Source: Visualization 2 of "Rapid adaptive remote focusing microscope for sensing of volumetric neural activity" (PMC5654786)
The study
The authors build a line-scanning two-photon microscope with temporal focusing, in which a deformable mirror shifts the focal plane, and use it to record calcium signals through a volume of the brain of living, awake adult Drosophila.

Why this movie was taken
It is a long recording from one fly exposed to odors. Mushroom body Kenyon cells express the calcium indicator GCaMP6f (LexAop-GCaMP6f; 247-LexA::VP16; grey, brighter when calcium rises). Kenyon cell bodies were imaged in different locations, with laser power varied from 70 to 140 mW, so the field and overall brightness may change for technical reasons. The five panels are most likely consecutive axial slices of one volume, each about 5 µm thick and 5 µm apart, as in the paper's figure. The printed clock (apparently min:s) runs from 00:00 to about 20:56. No scale bar; odor timing, frame interval and times of location or power changes are not given. No movement correction is described for this movie.

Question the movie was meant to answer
What happens to Kenyon cell fluorescence, across the slices and over time, during prolonged two-photon imaging of a fly given odors?

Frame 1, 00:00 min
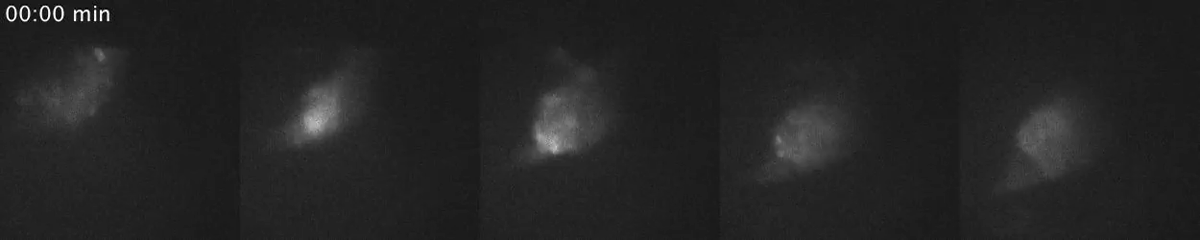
The mushroom body's Kenyon cells, roughly 2,000 per hemisphere in adult flies, turn odors into sparse patterns of activity used for learning. Their small somata pack around the calyx, where their claw-like dendrites receive cholinergic input from antennal lobe projection neurons, and their axons leave in a bundle toward the lobes. In other recordings, a given odor makes only a small fraction of Kenyon cells spike, because each needs several coincident inputs and the APL neuron feeds back inhibition. Depolarization admits calcium through nicotinic receptors and voltage-gated channels; GCaMP6f binds it and brightens, then dims over hundreds of milliseconds as calcium is cleared. The experiment asks whether odors evoke such transients through depth, and whether the cells keep a stable signal over a long exposure to laser light.

At the start, the labelled population already glows at a baseline level. It is faint and grainy in the first slice, as expected of a patch of packed somata, strongest in the second and third, and a rounded mass with a tapering extension in the last two, possibly calyx or neurite tract. A few brighter spots in the third and fourth slices could be active cells or simply strong expressers; one frame cannot separate calcium from indicator amount or depth-dependent excitation.

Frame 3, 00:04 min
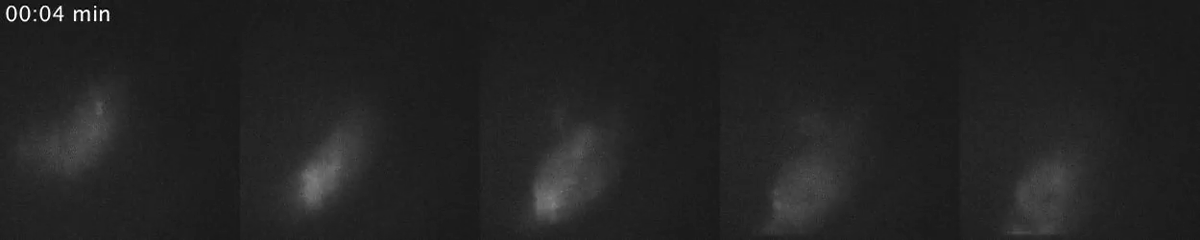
The Kenyon cell cluster has moved as a unit relative to the imaged volume. Its outline is displaced in the same direction in all five slices, by roughly a fifth to a quarter of the field and least in the first, and the second and third slices now cut a longer, narrower profile, so each plane probably samples different somata or neurites than before. In awake flies, muscle contractions around the proboscis and gut can push the brain this way within seconds; the experimenters choosing a new location would look similar.

GCaMP6f is dimmer by about the same fraction, a third, in every slice except the first. A shared drop that comes with a shift and softer detail is better explained by tissue leaving focus, or lower laser power, than by Kenyon cells falling silent together, though some calcium decline could be hidden in it. No cell shows a clear odor response. A bright spot persists at the same edge of the fourth slice, slightly favoring a strong expresser over a brief transient.

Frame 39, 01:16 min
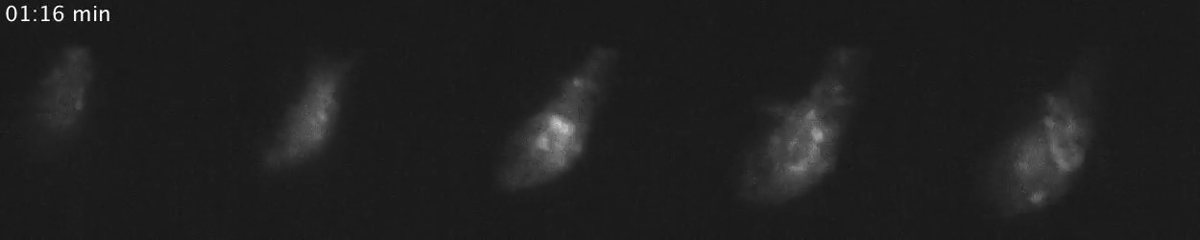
Groups of Kenyon cells now raise and clear their calcium three times within half a minute, the first convincing activity in this recording. The cluster settles by about 00:12, and near 00:24 a faint glow over the whole field drops and the tissue dims with it, so the light level probably changed. GCaMP6f then stays low and even until 00:44. At 00:48 compact patches brighten in the third and fourth slices, and by 00:52 they are gone. At 01:00 to 01:04 a different set of spots and strands lights up, mainly in the fourth and fifth slices, and clears by 01:08. At 01:16 patches return in the third slice, with a broken ring in the fourth and a curved band plus a separate spot in the fifth. The outline hardly moves and neighboring tissue stays dim, so motion or higher laser power cannot easily explain this.

The 12 to 16 s spacing suggests timed odor pulses driving projection neuron input, though stimulus times are not given. The 01:16 pattern resembles 00:48 more than 01:00, so the first and third inputs may share more cells than either shares with the second. Patches may be groups of active somata, while the ring and band may be neurite bundles or calycal dendrites. Isolated spots at 00:16 were gone by 00:20, so some early bright points may also have been transients.

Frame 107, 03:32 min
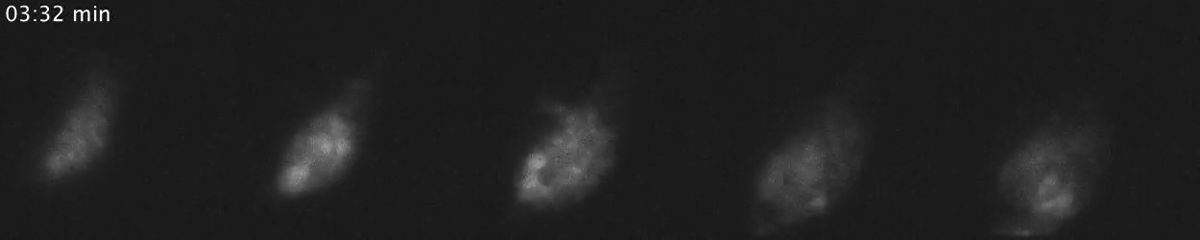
Kenyon cells recover, fire a second train of three calcium rises, rest while the tissue is repositioned, and then begin a third train. By 01:24 the 01:16 patches, ring and band have gone while the outline stays put, so they were reversible transients rather than strong expressers or lasting laser damage. About a minute after the first train, patches return at 01:48 to 01:52 in the third to fifth slices, strands at 02:04 to 02:08 in the fourth and fifth, and patches again at 02:20, each clearing within about 8 s. The same spacing as before favors timed odor pulses over spontaneous firing.

Between 01:12 and 02:36 the resting signal falls by roughly 40% in the first two slices and less in the deeper ones, through slow drift, bleaching or both.

At 02:40 the cluster jumps and blurs, and several different views follow. By 03:12 the side projection formerly in the fourth slice lies in the third, an axial shift of about one slice, most likely a chosen relocation.

By 03:32, with the outline steady, GCaMP6f roughly doubles in the second to fifth slices, most in patches curving around a dim spot, probably active somata beside an inactive or unlabelled structure. The unevenness points to calcium rather than laser power. The shift prevents matching these cells to those active earlier.

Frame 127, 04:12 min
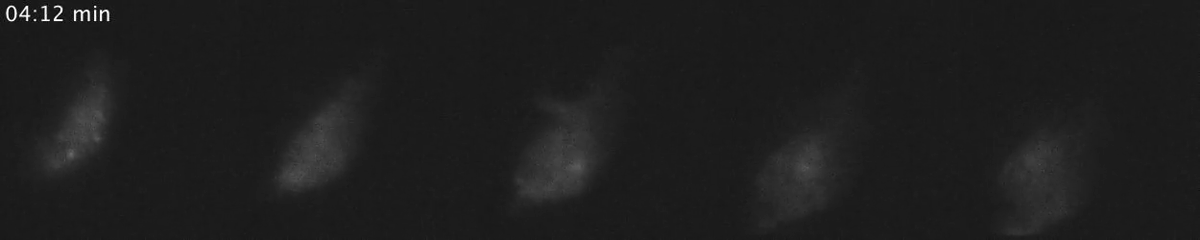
The Kenyon cells complete a train of three calcium rises, each with its own pattern and each followed by recovery. GCaMP6f is already dimmer at 03:36, though the same patches remain, and by 03:40 the second and third slices are nearly even. Because the patches fade into surroundings that stay visible, falling calcium explains this better than lower laser power alone. A response still visible after 4 s outlasts GCaMP6f's own decay, suggesting that spiking continued, perhaps through an odor pulse of several seconds.

At 03:48 to 03:52 a weaker activation takes a different form: spots in the first slice, patches in the third, and spots and strands in the fourth and fifth, while the second slice barely responds. It is gone by 03:56. At 04:04 patches brighten again in the second and third slices, with strands in the fourth, then clear by 04:08. The spacing of 12 to 16 s matches the two earlier trains, so timed odor inputs are likelier than an odor-offset response or spontaneous firing. The third rise is more like the first than the second is.

Spots that remain in the first, third and fourth slices at rest are probably strong expressers or bright neurites. The cells therefore remain able to recover after this much imaging.

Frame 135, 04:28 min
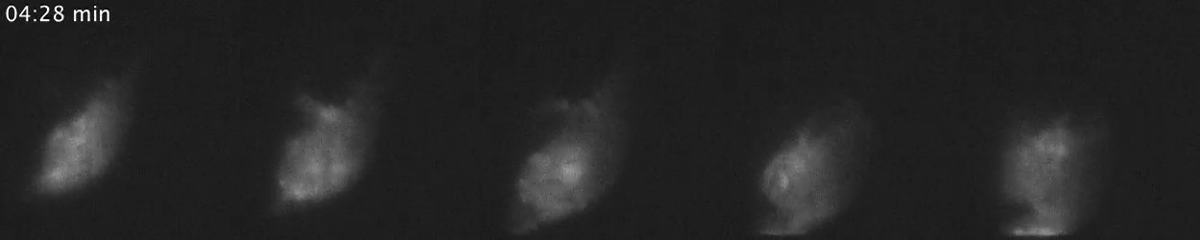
The Kenyon cells were probably not driven into a new, population-wide calcium rise here; what changed is mostly how they are being excited and which of them are sampled. At 04:16 even their resting GCaMP6f signal vanishes in every slice, which calcium loss could not do, so the laser was probably blocked. When the signal returns by 04:28, the whole cluster is brighter in all five slices, as expected if laser power was raised during the pause.

The imaged volume has also moved through the tissue by about one slice. The side projection seen in the third slice now lies in the second, and the bright margin once confined to the fifth also appears in the fourth. Different somata and neurites therefore fill each plane.

A patchy ring around a dim spot in the fourth slice might be active cells, or anatomy newly brought into focus. Only its later fading or persistence could tell, and this brighter level must serve as the new baseline.

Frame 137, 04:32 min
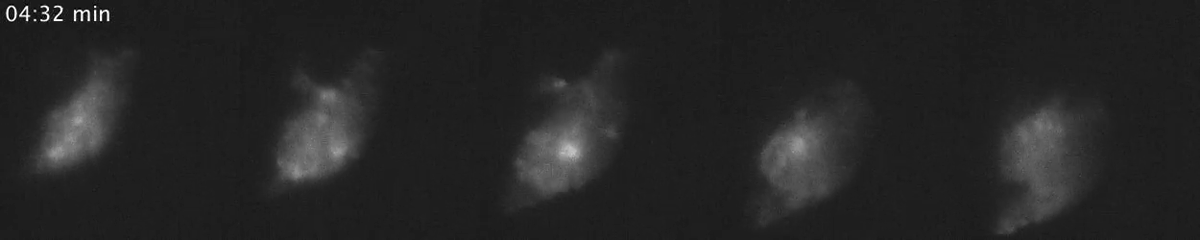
The Kenyon cell cluster shifts within the imaged volume here, and only a small part of the change could be calcium. All five slices move in the same direction by nearly a tenth of the field. The side projection and its tip look crisper in the second and third slices, so better focus or a slight axial movement could sharpen bright structures without any calcium change.

GCaMP6f brightens at a compact central spot in the third slice, already visible at 04:28, by more than a third, and more than the tissue around it. A similar spot already sat in the third and fourth slices at rest before the laser pause, so dense neurites or strong expression explain it better than a new response. Smaller spots that now stand out in the first two slices may be scattered somata or neurites raising their calcium, but with the movement this stays a guess; fading of the spots with the outline still would favor calcium.

The patchy ring in the fourth slice persists, leaning slightly toward anatomy. The bright margin in the deepest slices largely disappears as the tissue moves off the field's border, so it was probably partly an edge effect and weak evidence for the earlier axial shift.

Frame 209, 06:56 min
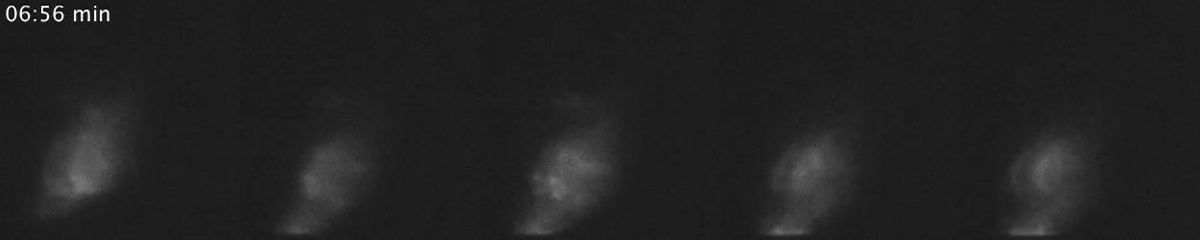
The Kenyon cells fire two full trains of three calcium rises with recovery after each rise, and then the view is lost and different tissue fills the imaged volume. GCaMP6f settles lower in all slices by 04:40, through falling calcium, lower laser power or both. Bands and patches then brighten, mainly in the first three slices, at 04:48, 05:04 and 05:20, and again at 05:52, 06:04 to 06:08 and 06:20 to 06:24. The outline stays nearly fixed and most patches fade within about 4 s. The middle rises of the two trains resemble each other closely, including compact patches in the second and third slices, and differ more from their neighbors, as if a fixed sequence of inputs recruited overlapping but distinct groups of cells. Odor input is the best explanation. Full recovery each time argues against lasting light damage so far.

The central spot in the third slice survives every quiet period, which fits a strong expresser or dense neurites.

At 06:36 to 06:40 even the resting signal vanishes in every slice, so the laser was probably blocked again. From 06:44 each view differs from the last, granular at 06:52, and by 06:56 the cluster is displaced and dimmer with its side projection nearly lost. Relocation is likelier than silencing or brain movement. Patches in the third slice could be active somata, but they lack a baseline.

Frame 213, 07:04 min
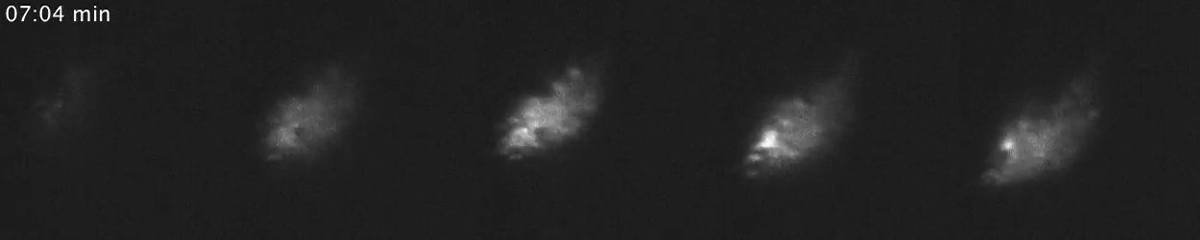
A different part of the Kenyon cell population now fills the imaged volume, so most of this change probably reflects which cells are sampled, not a calcium response. The cluster passes through a long, blurred profile at 07:00 and becomes compact and sharp by 07:04. Three such different views within eight seconds favor the experimenters searching for a new location over brain movement, supporting my 06:56 reading.

The first slice is now nearly empty while the next four hold labelled tissue, as if the volume starts at the edge of the cluster. Kenyon cell somata form a rind near the brain surface, so a shallower view with less scattering could explain the crisp, lumpy texture.

GCaMP6f is brightest in compact patches in the third and fourth slices, with a smaller spot in the fifth. These could be active somata, strong expressers or dense groups of cells, and laser power may also have changed. Without a baseline here, only fading with the outline still would show calcium activity. The 06:56 patches can no longer be tested.

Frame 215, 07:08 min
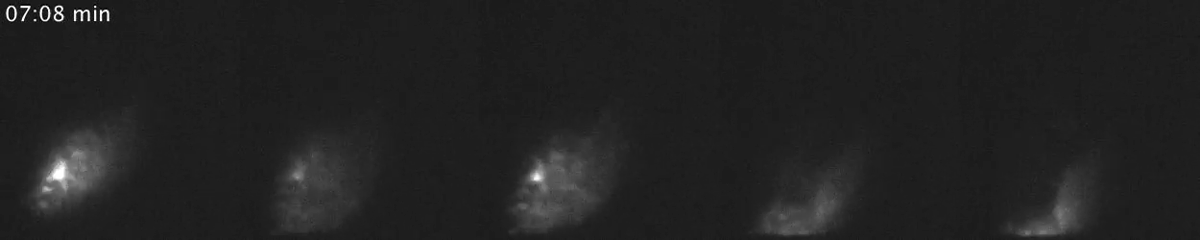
The imaged volume has probably moved deeper into the Kenyon cell cluster, so the change again reflects which cells are sampled. The first slice, nearly empty at 07:04, now holds a tapering cluster with a bright patch much like the one then in the fourth slice, which suggests an axial shift of roughly three slices (about 15 µm). The cluster is also displaced sideways in every panel, and its deeper part runs off the field. This supports the earlier reading that the 07:04 volume began at the cluster's edge.

In the two deepest slices, labelled tissue forms a bent band beside a dark space. This may be the somatic rind curving around weakly labelled neuropil, or simply the cluster's outer margin.

If it is the same patch, its persistence slightly favors strong expression or dense packing, though sustained calcium could last four seconds. A compact spot in the third slice far outshines its neighbors, but without a stable baseline its activity remains untested.

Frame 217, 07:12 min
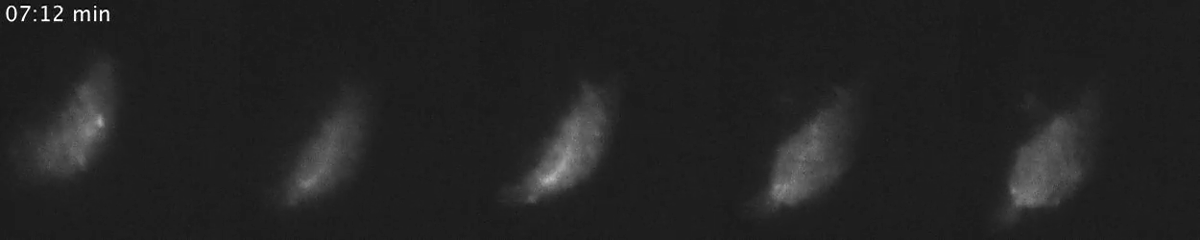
The imaged volume has jumped again within the Kenyon cell cluster, so the loss of the brilliant patches is not evidence that those cells' calcium fell. In four seconds every profile changed shape and moved back fully into the field, as expected if the experimenters are still searching for a location. Brain movement alone is less likely to cause such a large change. The patches at 07:08 therefore remain untested, as either calcium signals or strong expressers.

The first slice now has a bent outline somewhat like the band in the two last slices at 07:08, perhaps a further shift along the axis in the same direction. Beyond it, labelled tissue narrows to a crescent in the second and third slices, then fills out into a compact, fine-grained mass with a tail in the fourth and fifth. This could be densely packed somata or calycal neuropil.

GCaMP6f is fairly even here, apart from a small spot in the first slice and a bright margin in the third. That fits mostly resting cells, but this view needs its own baseline.

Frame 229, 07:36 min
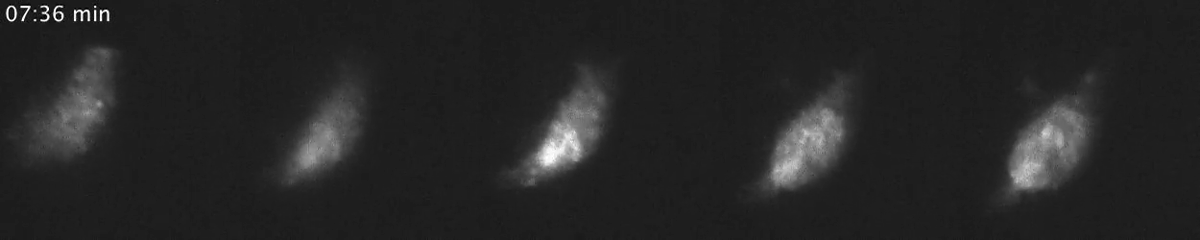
The Kenyon cells have launched a strong calcium rise, and this time there is a resting baseline to judge it against. After a small shift by 07:16, the cluster holds nearly still through 07:32 with low, steady GCaMP6f, so the search for a location seems to have ended. Within the next four seconds the third slice brightens intensely in one half, and many patches separated by dimmer gaps appear in the fourth and fifth, with a milder rise in the second. The first slice does not brighten, and the outline barely changes, so neither higher laser power nor movement explains the pattern well.

Odor-driven projection neuron input is the likely trigger. The patches in the rounded deeper mass might be calycal dendrites, which in other recordings respond more broadly than sparsely firing somata, but groups of active somata are also possible.

Small spots in the first slice, steady until 07:32, fade slightly; a slight focus shift could explain this as well as falling calcium.

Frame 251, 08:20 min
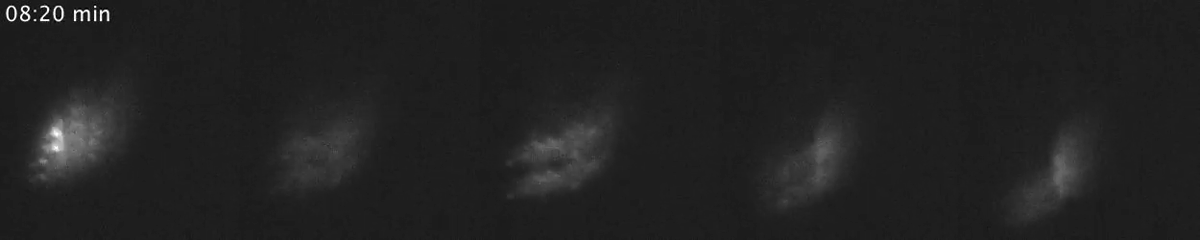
The Kenyon cells complete another train of three calcium rises, 16 s apart and each returning to rest, the same arrangement as in the earlier trains, so timed odor pulses remain the likely cause. The 07:36 response has largely faded by 07:44. At 07:52 GCaMP6f brightens in a different set: scattered spots in the first slice, probably somata, a broad part of the third, and compact spots in the fifth that were not bright before. Traces last to 07:56 and are gone by 08:00. At 08:04 a single spot flickers in the fourth and fifth slices, and at 08:08 a weaker rise in the third to fifth slices recalls the 07:36 pattern, with overlapping central and marginal patches. The same input may have recurred with a smaller response, through adaptation or a weaker stimulus, or a related input may recruit many of the same cells. The outline holds still throughout, and baselines at 08:00 and 08:12 match closely, arguing against movement or lasting light damage. A bright strand in the third slice survives each rest, so it is probably anatomy.

By 08:20 every profile has changed, most likely a new imaging location. The bright spots in the first slice and the paired bands in the third have no baseline, so they cannot yet be called activity.

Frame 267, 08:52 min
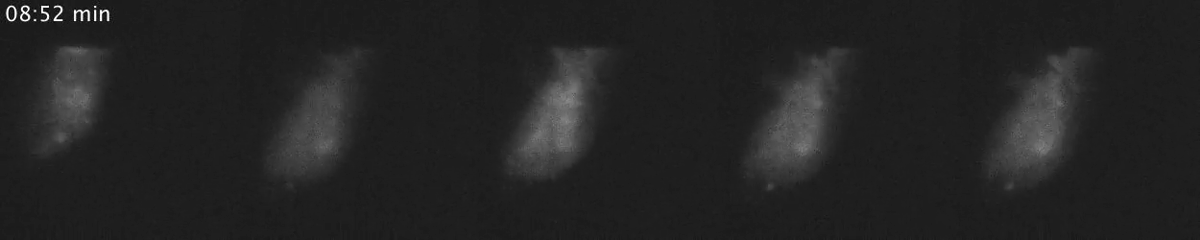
The Kenyon cells cannot be read for odor responses over this interval, because different tissue keeps replacing them in the imaged volume. Within about half a minute the cluster runs off one border of the field, comes back compact and lumpy at 08:32, leaves again as a dim, smooth mass, and by 08:52 extends past the opposite border. Such large, repeated jumps fit experimenters searching for a location better than brain movement alone. The bright spots and paired bands at 08:20 therefore remain untested.

At 08:32 GCaMP6f is patchy in all five slices, probably groups of packed somata, some perhaps active. At 08:48 a bright central spot and a side projection recall the location imaged from 04:28 to 06:32, possibly a return to it; the spot's loss by 08:52 comes with displacement, so it need not be falling calcium.

GCaMP6f is now fairly even, as in mostly resting cells. The last two slices look nearly alike, with a small spot beside the cluster's tip in both, perhaps tissue extended along depth or light shared between slices.

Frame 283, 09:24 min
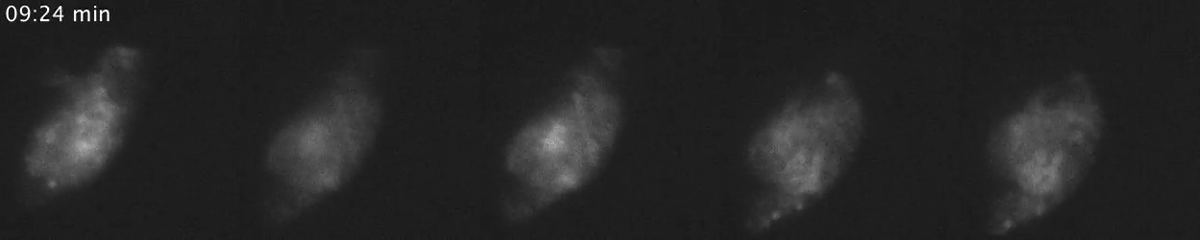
The Kenyon cells have launched another broad calcium rise, the first readable one since the search for a location resumed. After a dim, blurred view at 08:56, the cluster settles by 09:04 and GCaMP6f stays low and steady through 09:12. The first slice now has the side projection and tip spot that the deepest slices had at 08:52, so the volume has probably moved about 15–20 µm along the axis.

By 09:20 GCaMP6f brightens in patches in the first, fourth and fifth slices; by 09:24 more separate patches appear in the first, and the third joins in along one margin. The second rises only mildly. The outline and the tip spot in the first slice barely change, so higher power or sharper focus explains this poorly. Odor input recruiting successive groups of somata or dendrites is likely.

The central spots in the first and third slices were bright at rest, so they are probably anatomy, partly overlaid by activity.

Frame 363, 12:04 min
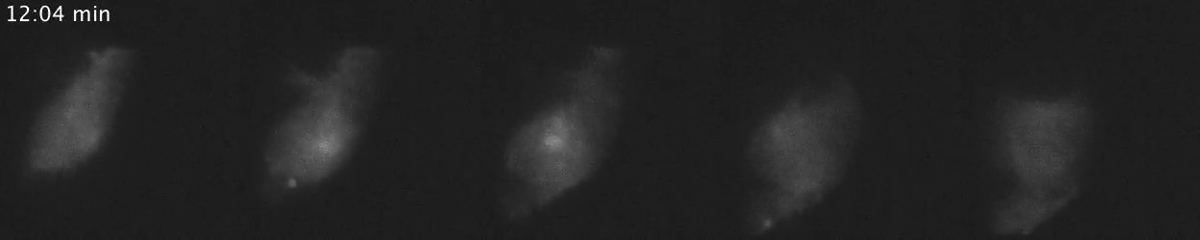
The Kenyon cells go through two more rises of the current train and then two complete trains of three, returning to rest every time. The 09:24 patches clear by 09:28. At 09:36 to 09:40 many patches and strands light up in all five slices, and at 09:52 bright strands, possibly neurite bundles, run along one margin of the second and third. Both rises clear within about 8 s.

At 10:04 the third slice stays the same while its neighbors change: the old first slice now matches the second, and the old fifth matches the fourth. The slices have therefore been spread about twice as far apart in depth around the third, so the flat-edged profile in the fifth is newly sampled deeper tissue.

From then on the outline is steady. Rises come at 10:28, 10:44 and 11:00, and again at 11:28, 11:40 to 11:44 and 11:56. The first and third of each train share much of their pattern, brightest in the first three slices, while the middle one recruits other patches, most clearly in the third. Each position in the train repeats its own pattern a minute later, as expected if a fixed sequence of odors drives overlapping groups of somata or dendrites.

Resting levels at 12:04 are within about 5% of 10:08, arguing against lasting light damage. The central spots persist at rest, supporting anatomy.

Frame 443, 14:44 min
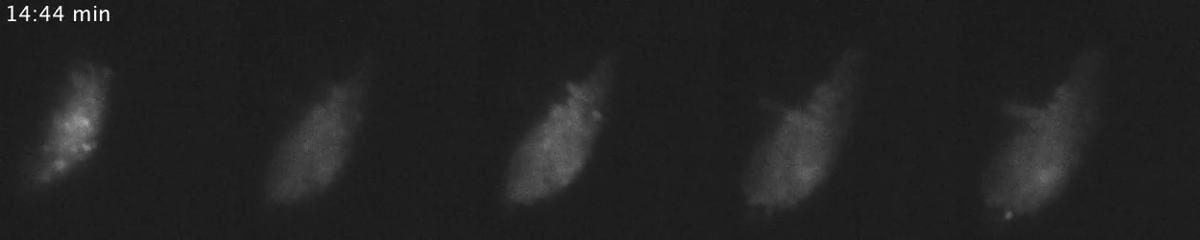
The Kenyon cells fire a full train before a change of location and another full train after it, so the newly sampled cells respond as well. After rest until 12:20, GCaMP6f rises at 12:24 to 12:28 in all five slices, at 12:40 to 12:44 in patches brightest in the third, and at 12:56 strongly in the first three slices. Each clears within about 8 s, the last by 13:04 in the same tissue, so the decay is calcium and not movement. These patterns repeat those of the two trains before.

Between 13:12 and 13:20 the slices are brought closer together in depth and the volume is moved, probably on purpose. The side projection and tip spot now lie in the fifth slice. The first slice cuts a granular patch, probably somata in the rind near the cluster's edge, whose bright spots persist through 14:44, favoring strong expressers.

In this shallower view a new train follows. At 13:40 a compact central mass lights up in the second and third slices with a ring in the two deepest; at 13:56 to 14:00 separate spots and patches appear instead; at 14:12 the central mass returns. Between rises the resting signal in the last four slices changes by no more than about 3% over 80 s, so bleaching is slight here.

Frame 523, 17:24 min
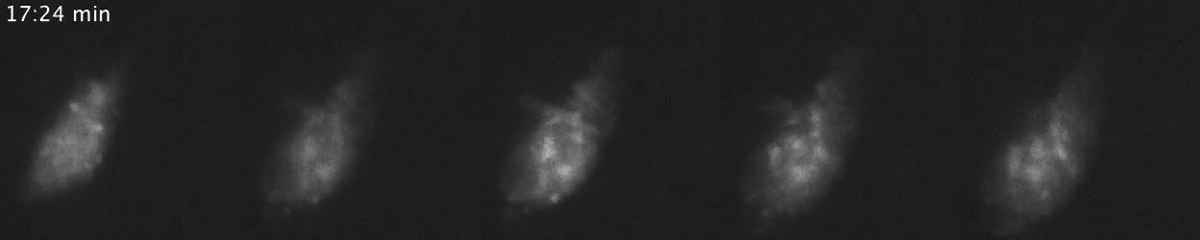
The Kenyon cells answer a repeating three-part stimulus through two full trains and into a third, with rest between responses. In the shallow view, a compact central mass lights up in the second and third slices at 14:48, 15:20, 16:00 and 16:32, while separate spots and patches mark the middle rises at 15:04 to 15:08 and 16:16 to 16:20. Middle rises match each other, and first and third rises match each other, far better than they match across.

One small spot in the third slice behaves differently: it appears after the 15:20 response and stays bright through 16:40. A single soma holding raised calcium could do this, since Kenyon cell somata can outlast an odor by seconds (PMC5960692), but 80 s is long, so injury or a cell moving into focus is also possible.

By 16:44 the side projection and tip spot have passed from the fifth slice to the third, probably a relocation. A companion recording of this same stretch prints the odors: the rise at 17:08 comes with isoamyl acetate and the one at 17:24 with methylcyclohexanol. Odor drive is therefore established here. At 17:08 about half of the labelled tissue brightens by more than 50%; at 17:24 patches surround dimmer areas, perhaps calycal dendrites. The third slice's central spot was visible at rest, so it is probably anatomy overlaid by activity.

